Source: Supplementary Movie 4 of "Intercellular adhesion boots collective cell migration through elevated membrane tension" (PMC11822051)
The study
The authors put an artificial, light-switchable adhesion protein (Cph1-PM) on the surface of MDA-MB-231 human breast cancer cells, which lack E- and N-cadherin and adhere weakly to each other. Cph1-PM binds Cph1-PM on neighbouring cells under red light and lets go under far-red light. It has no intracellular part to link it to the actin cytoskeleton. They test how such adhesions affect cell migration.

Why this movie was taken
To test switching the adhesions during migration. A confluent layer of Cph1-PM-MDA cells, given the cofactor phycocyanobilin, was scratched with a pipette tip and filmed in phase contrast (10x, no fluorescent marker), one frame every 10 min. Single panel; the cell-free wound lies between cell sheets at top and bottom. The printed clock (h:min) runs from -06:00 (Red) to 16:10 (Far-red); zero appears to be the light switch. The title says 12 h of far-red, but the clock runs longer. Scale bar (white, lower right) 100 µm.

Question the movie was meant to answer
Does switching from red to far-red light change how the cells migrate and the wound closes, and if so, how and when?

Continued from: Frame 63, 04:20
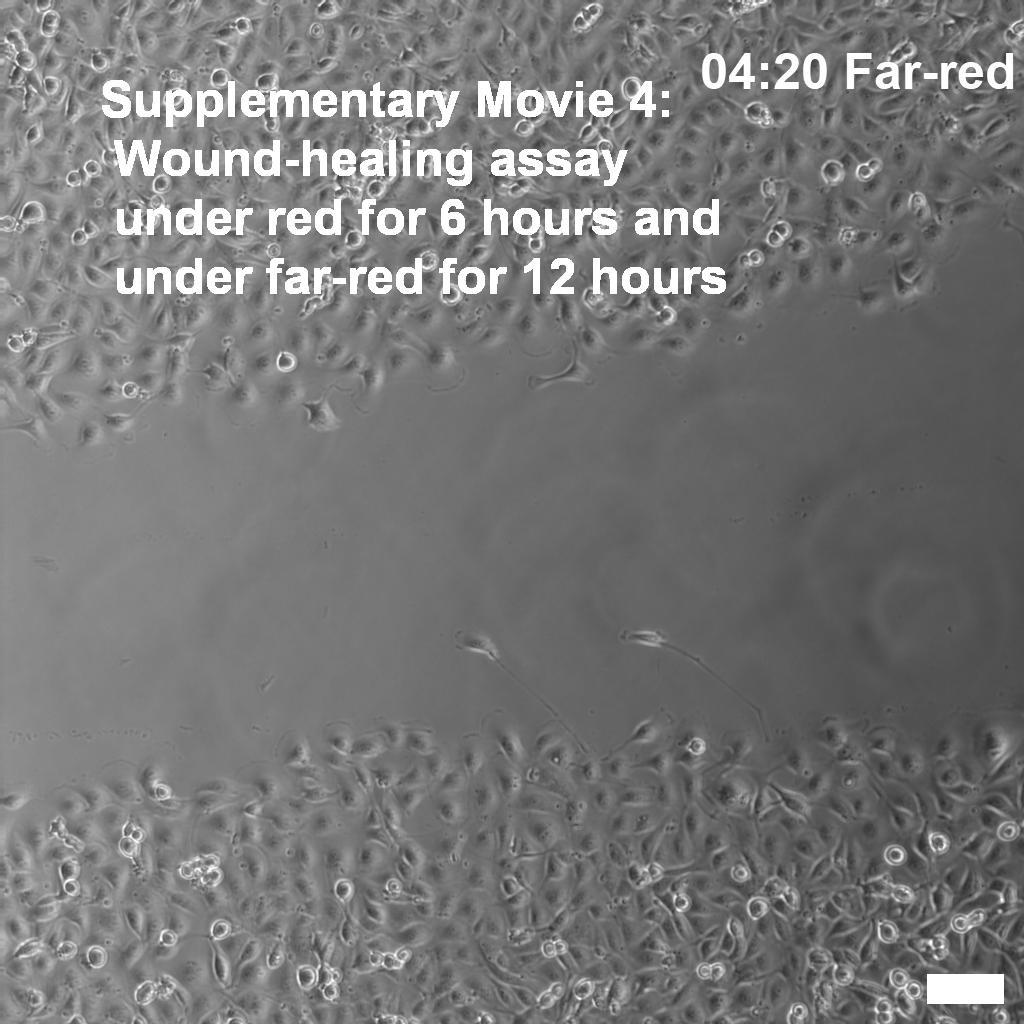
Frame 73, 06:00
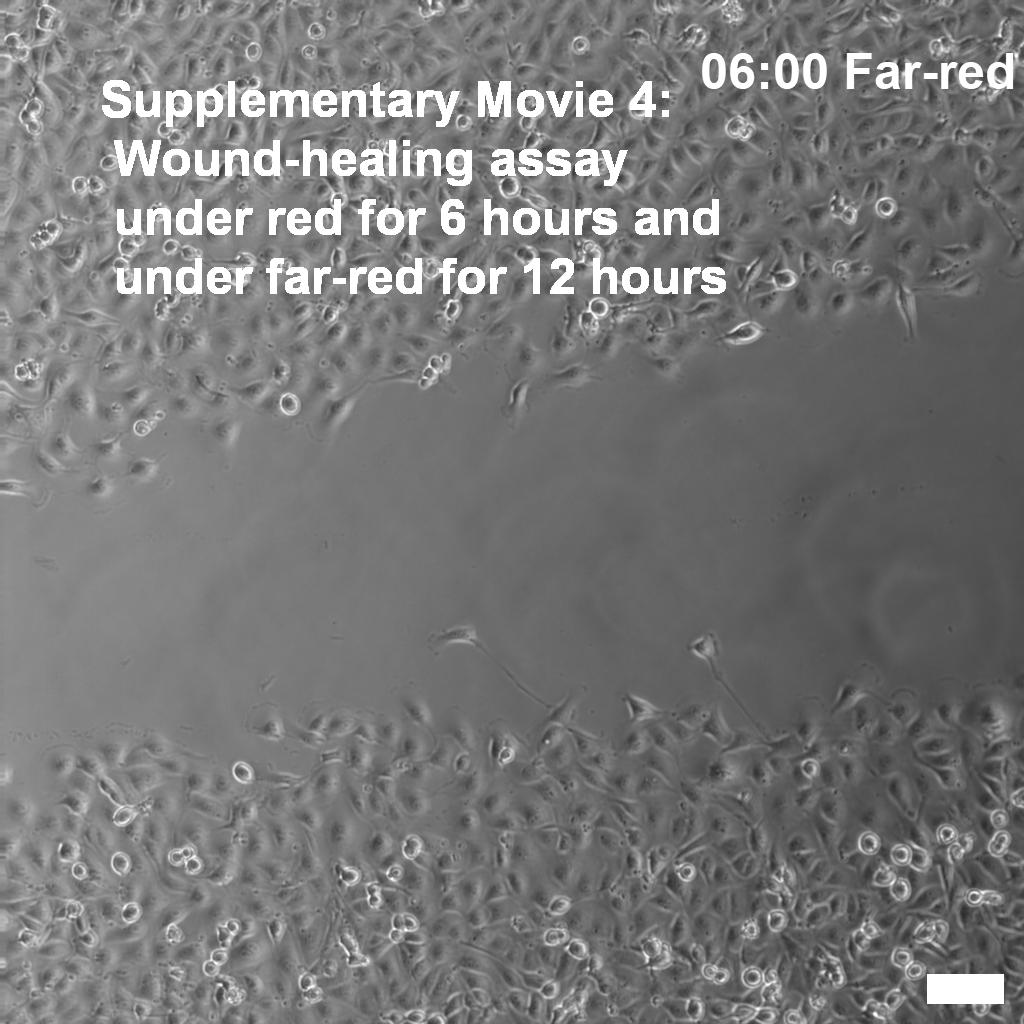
The elongated escapee reverses polarity and backtracks, showing that a free cell need not keep heading into open substrate. It stretches thin by 04:40, its body slides back toward the tail, and its old front withdraws between 05:10 and 05:30. By 06:00 it has shifted about 75 µm backward, with a small triangular front spreading again. The tail has shortened and straightened while its far end holds, so contractile tension probably pulls the body toward this anchor once frontal grip fails. That end now runs into a drawn-out cell of the lower sheet, so the anchor may be a cell–cell attachment as well as, or instead of, the substrate. The forked escapee gains only about 30 µm, and edge cells of the lower sheet are catching up with both tails.

The sheets advance unevenly, with active stretches gaining about 30–65 µm in 100 minutes, so six hours of far-red have produced no clear speed-up. More edge cells project as points or wedges, suggesting looser coordination at most. Behind the lower edge, one cell rounds up and is split by 05:00–05:10, and a second rounds up at 05:00 and is two-lobed by 05:30; both then flatten, consistent with mitosis.

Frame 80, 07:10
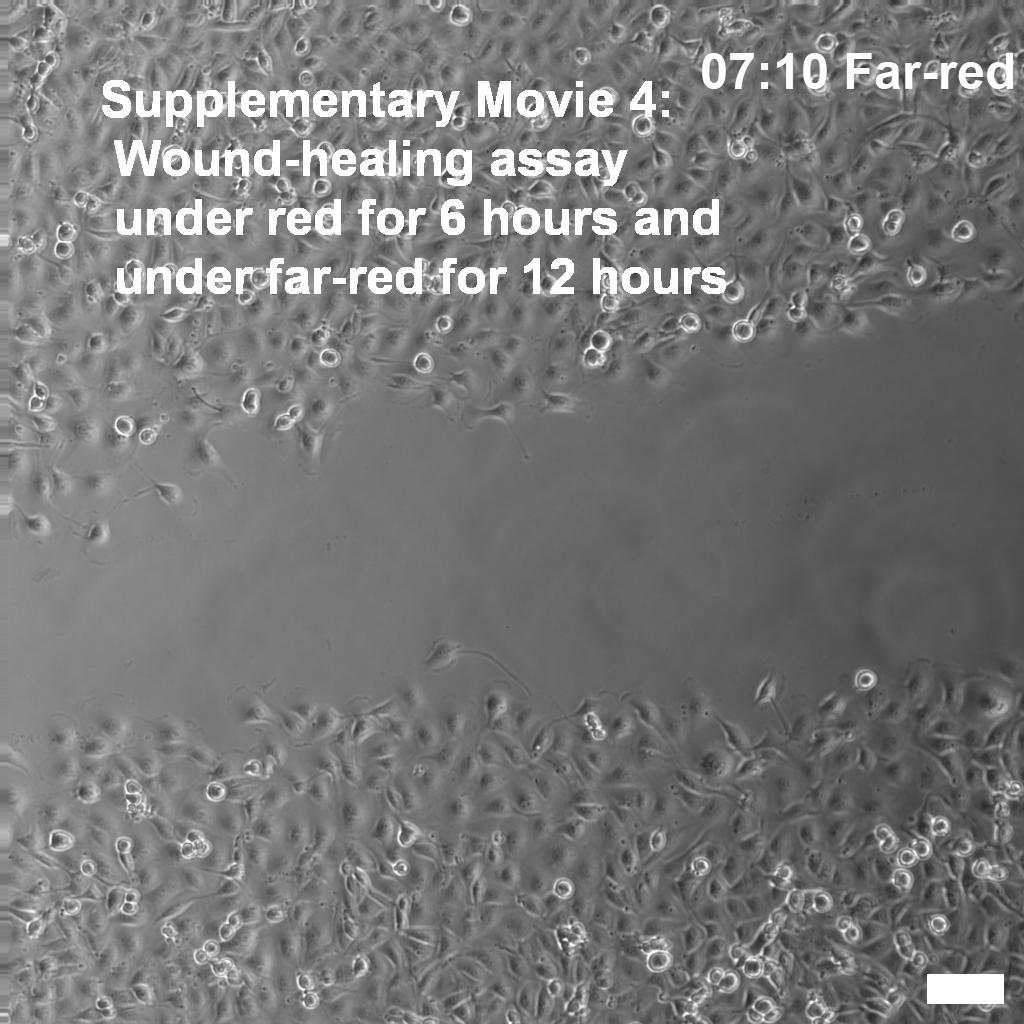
Seven hours into far-red, the sheets still close the gap at close to the earlier pace, roughly 40–50 µm in 70 minutes along most of the wound, with both margins contributing about equally, so Cph1-PM release still has no obvious effect on overall speed. The upper front does look looser at its left end, where several cells project ahead on thin tethers. That is what weaker cell-cell holding would predict, but ordinary edge migration could also do it.

The elongated escapee continues to backtrack, with its largest step between 06:20 and 06:40, and its short tail now ends on a cell of the lower front. The body is thus hauled back to the sheet it left, which a cell–cell attachment at the tail's end would explain at least as well as a grip on the substrate. The forked escapee stalls. Its tail has lost its old far end and curves slackly, suggesting that the rear anchor finally let go.

Some edge cells have stopped crawling to round up, one in the upper front by 06:20 and the leading wedge cell of the lower front by 07:10, probably for mitosis. A round cell behind the upper front becomes two-lobed by 06:40, consistent with division.

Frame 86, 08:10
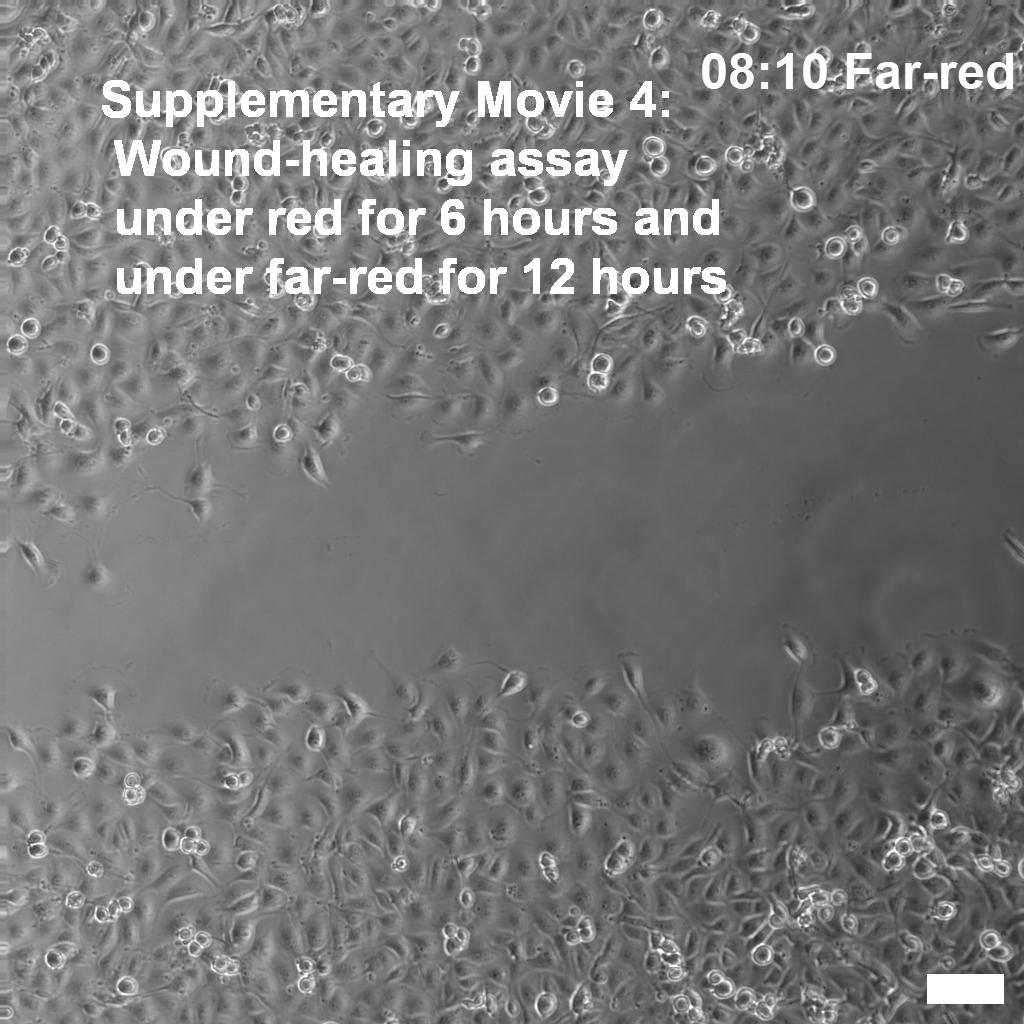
Eight hours into far-red, the sheets keep crawling at their earlier combined pace, narrowing the gap by about 40–65 µm in an hour where both fronts are active. What is changing is the shape of the edges rather than their speed: at the upper front's left end, cells advance about 45–55 µm on drawn-out tails, and a new spindle-shaped cell projects from the lower front. Looser contacts after Cph1-PM release could permit this, but edge crowding relaxing with time could too.

The elongated escapee stops backtracking and, from about 07:30, crawls back into the wound at roughly 1 µm/min, its tail stretching behind it to the cell at the lower front. The forked escapee barely moves, and the lower front is reaching it.

Division is under way along both edges. Two more upper-edge cells round up by 07:40–07:50, pausing their crawling while neighbours hold the front. At the lower front, the rounded wedge cell elongates and blebs at 08:00 and is two-lobed by 08:10, and a rounded cell behind the edge turns into a blebbed pair at the same time, both as expected of cytokinesis. The upper-edge cell rounded earlier also becomes irregular and blebbed from 08:00, which could likewise be division, or death.

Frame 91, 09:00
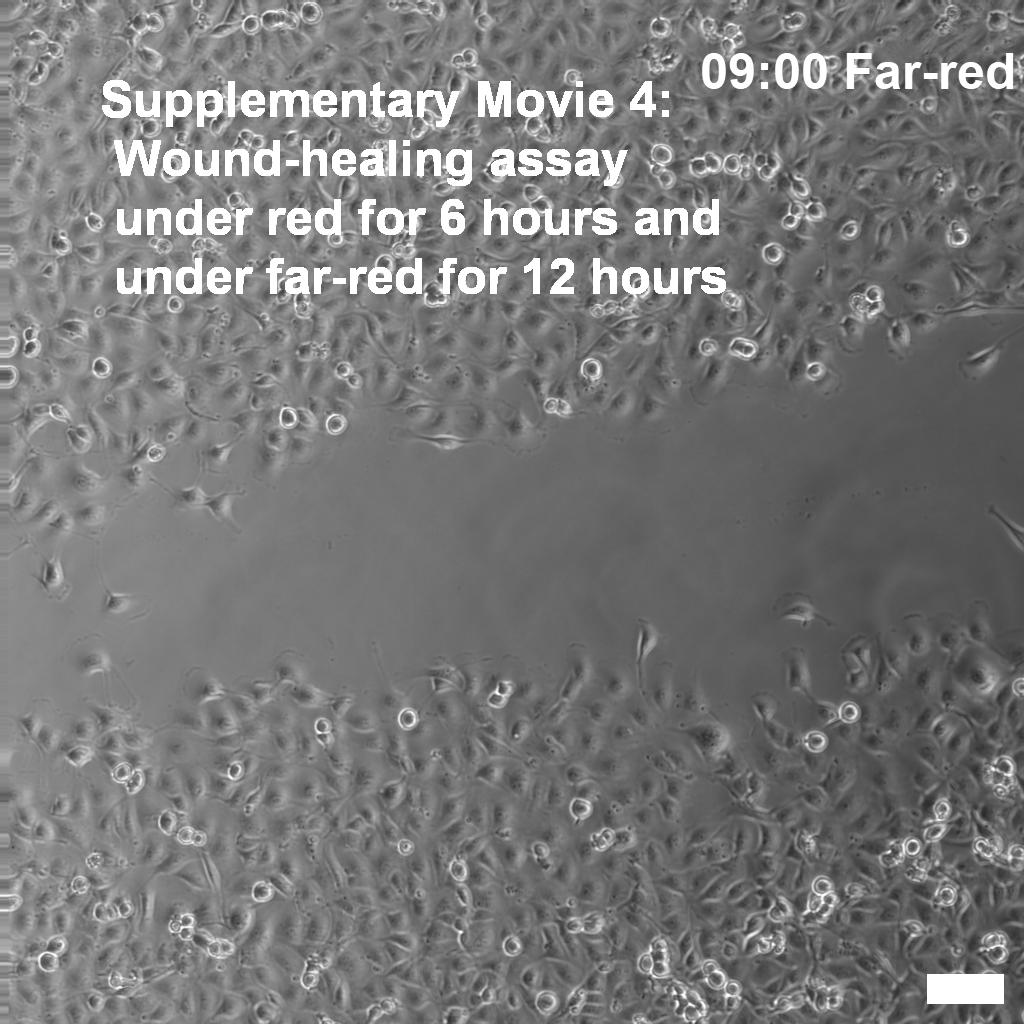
Nine hours into far-red, the edge cells still crawl while several divide, and neither process visibly breaks up the fronts. The gap narrows by roughly 30–45 µm in 50 minutes, about the earlier pace. Dividing cells must give up most of their substrate grip to round up, so they pause locally. The former wedge cell's two daughters flatten into the lower front by 08:50–09:00, and the blebbed pair behind that edge flattens too, so blebbing there did not mean death. Next to them two other cells round up, one by about 08:20 and one by 08:50, the second being drawn back from the edge as it does so; they are probably entering mitosis in turn. An upper-edge cell also becomes two-lobed.

The elongated escapee spreads a broad crescent lamellipodium and advances about 45 µm. Its stretched tail, still extending to the cell behind at 08:50, is gone by 09:00, probably because its rear attachment yielded. The spindle cell and another cell at the lower front's left end also pull ahead at about 1 µm/min on thin tails. Such outrunning fits looser contacts but also occurred under red.

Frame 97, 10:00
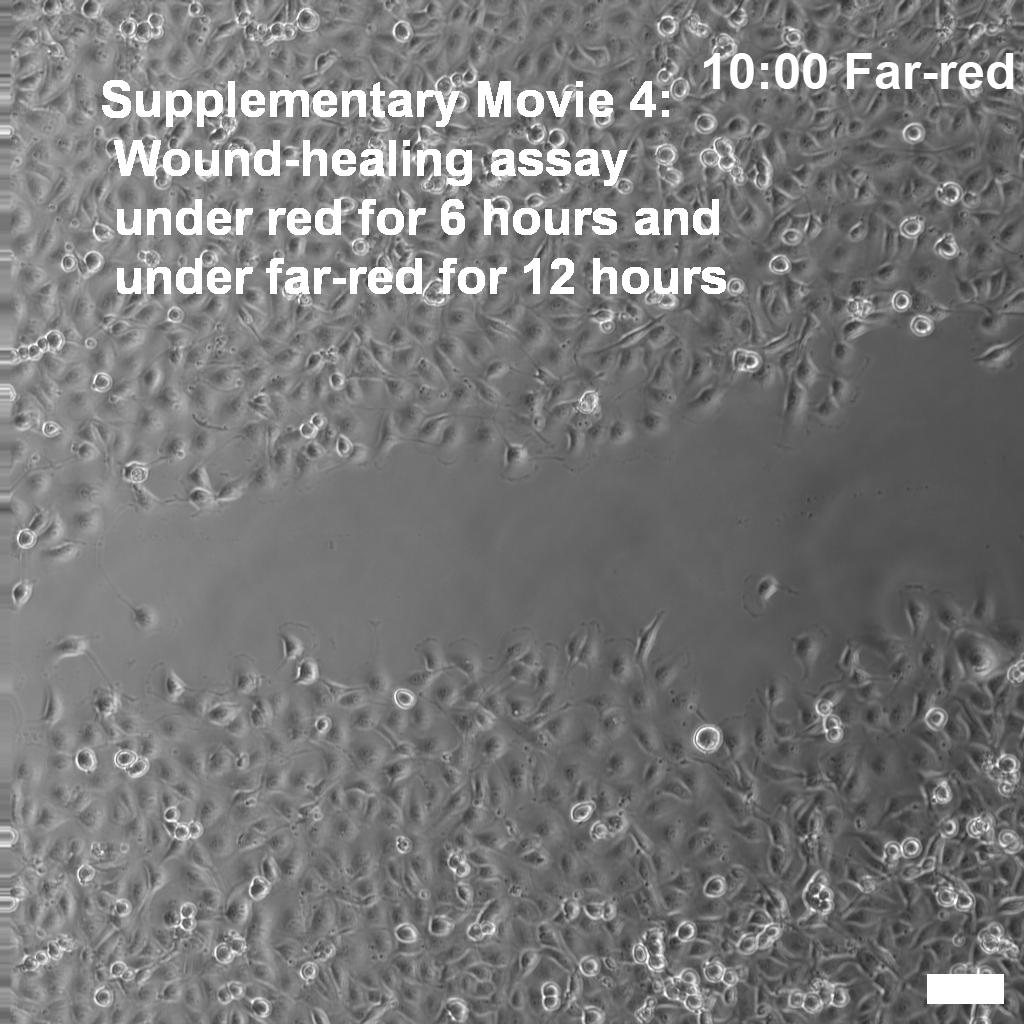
Ten hours into far-red, crawling still carries both fronts inward, while mitosis temporarily removes some edge cells from the advance. The gap narrows by roughly 40–65 µm in an hour along active stretches, within the earlier range, with no scattering.

A large, flattened cell at the lower edge loses its lamella by 09:30 and is round and bright by 09:40, larger than other rounded cells. It is probably entering mitosis, perhaps as a polyploid cell, though it has not divided. Its pause leaves a notch while neighbours advance beside it. Two rounded cells nearby become two-lobed between 09:20 and 09:30, consistent with division.

The elongated escapee crawls about 50 µm behind a broad lamellipodium, now with only a short tail, so sustained movement does not require a rear anchor. The spindle cell stalls and neighbours catch up, showing that outrunning is often temporary. At the wound's left end, an upper-front cell still trails a long, thin tether as it approaches cells from below, so looser contacts remain possible but unproven.

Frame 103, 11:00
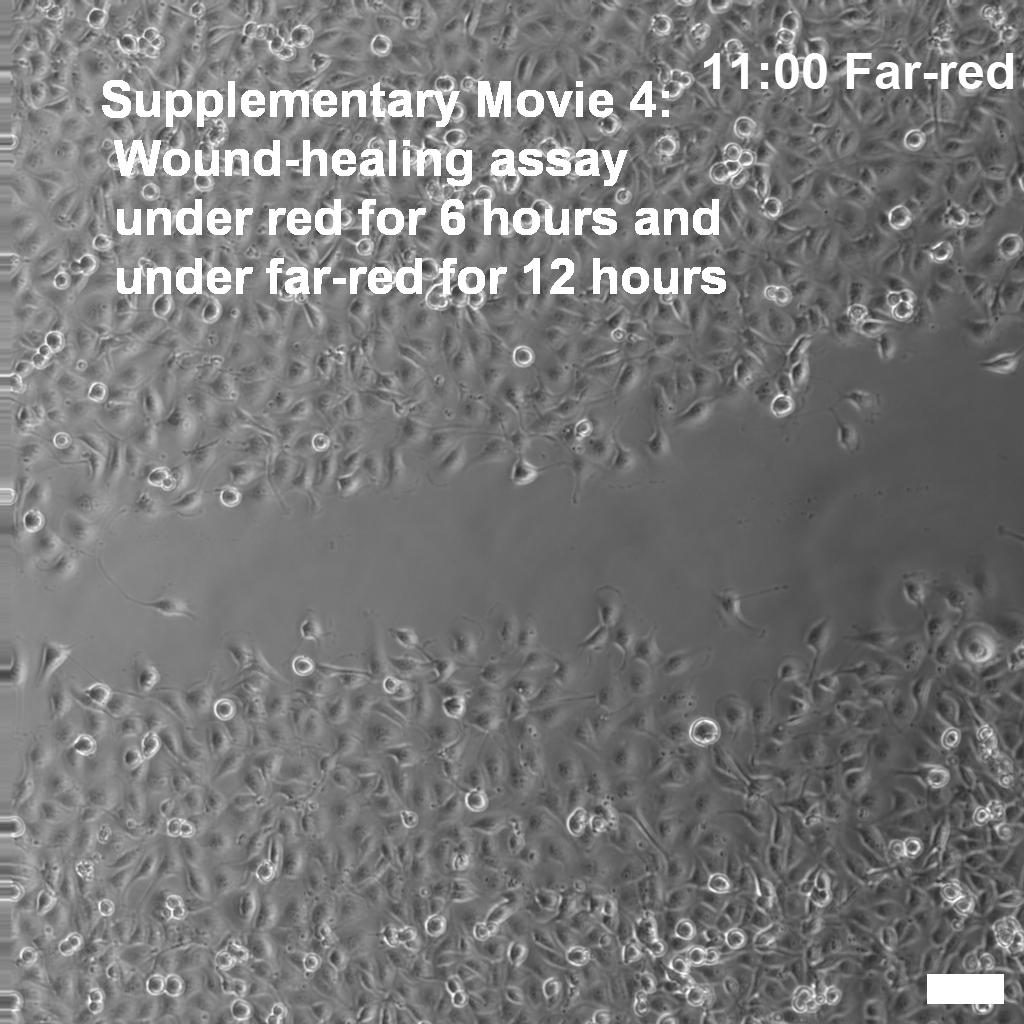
The cells keep closing the wound by crawling, and two upper-front cells now appear to separate from the sheet, probably the first new escape seen under far-red. By 11:00 they lie roughly 60 µm ahead of the nearest margin, close together and with no clear link to it. Freed Cph1-PM contacts could allow this, but it comes over ten hours after the switch and red light had two escapes. A neighbour also rounded up nearby, probably for mitosis, which may have opened the gap. Overall pace is unchanged: the wound narrows about 30–65 µm along active stretches.

The tethered cell at the wound's left end repolarises, turning along the wound with its tether still attached. The elongated escapee crawls about 50 µm but becomes three-pronged after 10:20, with its tail lengthening again, so protrusion outpaces rear release.

The unusually large round cell has not divided after 80 minutes, suggesting delayed mitosis, whereas the nearby two-lobed pair has flattened again, consistent with daughters respreading.

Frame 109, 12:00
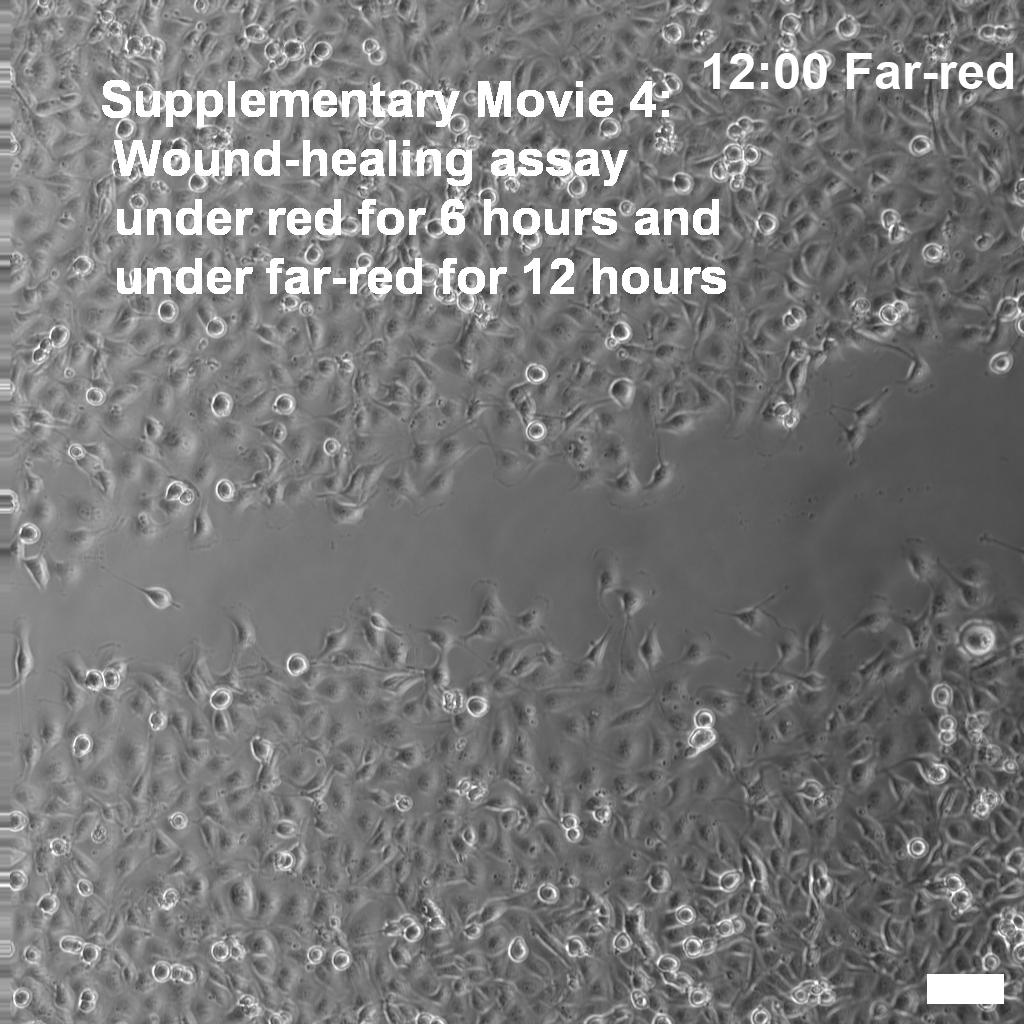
Twelve hours into far-red, the cells still close the wound by crawling, narrowing it by about 35–65 µm along active stretches this hour, with no speed-up or widespread scattering. The detached upper pair stays close together ahead of its margin and goes almost nowhere, so escape has not made these cells faster.

Mitosis locally reverses the advance. A pointed upper-edge cell rounds by 11:10 and is then drawn roughly 40–50 µm back while neighbours spread past it. Having lost most of its substrate grip, it was probably pulled back by tension in retraction fibres or attachments to neighbours. The unusually large round cell elongates at 11:10 and is lobed by 11:20, confirming delayed division; its daughters look unequal, which would suit an abnormal or polyploid mitosis. By 12:00 the upper-edge cell beside the detached pair is two-lobed, so it too had rounded to divide.

The elongated escapee drifts about 30 µm, still multipronged, as the lower front reaches it. The tethered cell at the wound's left end shortens back along its tether. One rounded upper-sheet cell becomes irregular and blebbed by 12:00, which could be death but looks much like the blebbing of cells dividing elsewhere here.

